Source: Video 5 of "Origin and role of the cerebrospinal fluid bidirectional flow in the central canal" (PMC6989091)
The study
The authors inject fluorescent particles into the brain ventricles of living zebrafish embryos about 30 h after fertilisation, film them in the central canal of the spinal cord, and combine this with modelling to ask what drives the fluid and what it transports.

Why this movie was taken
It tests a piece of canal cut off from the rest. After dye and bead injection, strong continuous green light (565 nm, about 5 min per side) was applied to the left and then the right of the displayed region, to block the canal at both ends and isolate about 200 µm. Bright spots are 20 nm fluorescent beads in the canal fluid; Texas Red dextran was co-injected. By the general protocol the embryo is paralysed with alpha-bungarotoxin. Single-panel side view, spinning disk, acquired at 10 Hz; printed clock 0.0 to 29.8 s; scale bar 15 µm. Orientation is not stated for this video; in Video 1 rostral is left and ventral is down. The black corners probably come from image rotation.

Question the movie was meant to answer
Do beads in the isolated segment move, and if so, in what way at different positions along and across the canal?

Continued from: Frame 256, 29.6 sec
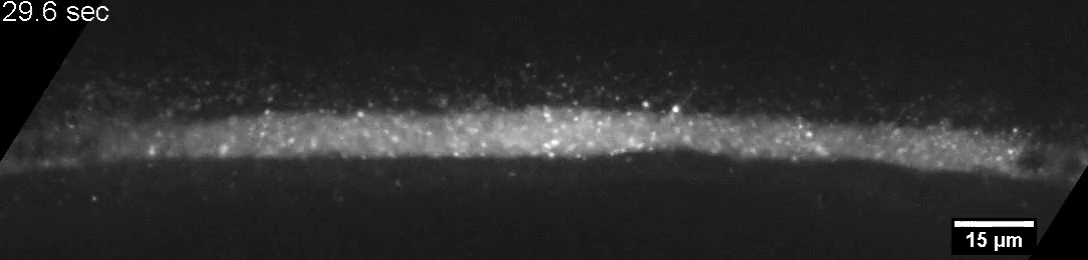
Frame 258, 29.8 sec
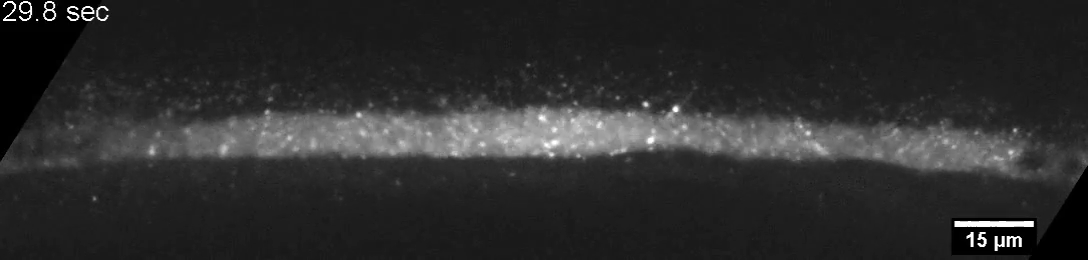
The two opposing streams are still present as the movie ends, fitting ventral cilia that push fluid tailward while it returns dorsally. The diffuse group near the ventral wall resolves into one bright aggregate, probably the one that sank earlier. It moves at least 0.8 µm tailward from 29.7 to 29.8 s, near 8 µm/s as in earlier ventral runs. Meanwhile, a dorsal aggregate, probably the one heading for the wall in the last note, travels about 0.9 µm headward (near 4 µm/s) and sinks about 0.5 µm. A spot near mid-lumen barely shifts, as expected between opposing streams. The fixed ventral cluster excludes tissue drift, though thermal motion could produce steps this short.

Over 30 s, beads in the probably sealed segment drifted headward dorsally and tailward ventrally in the same stretches of canal, with aggregates crossing between the two, while the tail-side third showed jitter with almost no drift. Opposite streams side by side are not what a pressure difference along the canal would give, so local forcing explains them better. Cilia are the likely source, but the movie does not show them.

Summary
Ependymal cells line the central canal. In other work at about this age, ventral motile cilia are the most active, ventral CSF moves caudally and dorsal CSF rostrally, with local vortices (PMC6143598). Headings here assume Video 1 orientation. In this probably sealed segment of a paralysed embryo, fluid kept moving for all 29.8 s. Dorsal beads drifted headward and ventral beads tailward, in stretches that kept their place. About 10-20 µm tailward of a fixed ventral bead cluster, dorsal beads ran headward at about 8 µm/s throughout; 22-45 µm headward of it, opposing streams ran at about 2-4 µm/s. Gaps with little or reversed flow lay between. The tail-side third showed jitter with almost no drift. Bright aggregates crossed between layers: one probably circled in about 3 s (6.5-9.6 s), and another traced a loop at 18-19 s inside the fast stretch. One stayed beneath the dorsal wall from 13.4 to about 19.8 s, then sank away. Locally forced, stationary whorls fit best; the cilia themselves were not seen.

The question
The movie answers largely. Beads do move in the isolated segment, and the way they move depends on position. Across the canal, average drift passes from headward dorsally (0.5-0.9 µm/s averaged along the segment) through zero below mid-lumen to tailward ventrally (0.3-0.5 µm/s). These averages are low because stuck beads and thermal jitter pull them toward zero. Along the canal, the opposing streams are strong in some stretches, absent in others and almost absent in the tail-side third. The same measurement gives a similar profile in the uncut embryo of Video 1 and almost none in an elipsa ciliary mutant whose beads only jitter (Video 4), so the isolated segment keeps a cilia-like pattern without its ends open. Aggregates crossed the canal and turned far from the blocks (6.8-9.6, 18.1-19.8, 20.0-22.6 s). Dorsal aggregates moved tailward locally at 16-18 and 28-29 s, and aggregates sank repeatedly near one place 10-11 µm tailward of the cluster. Single 20 nm beads diffuse too fast to follow, several aggregate identities are uncertain, and neither the seal nor the orientation is verified here. Ciliary forcing is inferred.

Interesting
1. The whorls stay put for 30 s, with fast stretches, gaps and one repeated site of descent. Local groups of active cilia, or the changing canal width, could set their positions. Aggregates nevertheless pass between dorsal and ventral layers, helped by thermal motion (roughly 0.3-1 µm²/s), so fixed whorls could still speed mixing of CSF signals. Confidence in the fixed positions is good, in their cause low. Imaging cilia and beads together in one embryo would test it.

2. The ventral cluster stayed fixed while aggregates passed it, and one aggregate left the dorsal wall after more than 6 s. The canal surface may hold particles with differing strength, perhaps at sensory-neuron projections, mucus-like material or the Reissner fiber. The fixation is clear; the binding sites are a guess. Bead-coating changes and labelled surface structures would test it.

3. Spots beyond the dorsal wall were present from 0.0 s, and about two thirds were still in place at the end. Similar spots lie dorsal to the canal in the uncut embryo of Video 1, so the light used to block the canal is probably not their cause. Beads may have leaked between dorsal cells, entered them, or reached the smaller dorsal opening of the lumen described with Video 11. Confidence is low. A membrane label and optical sections through the dorsal cord would separate these.

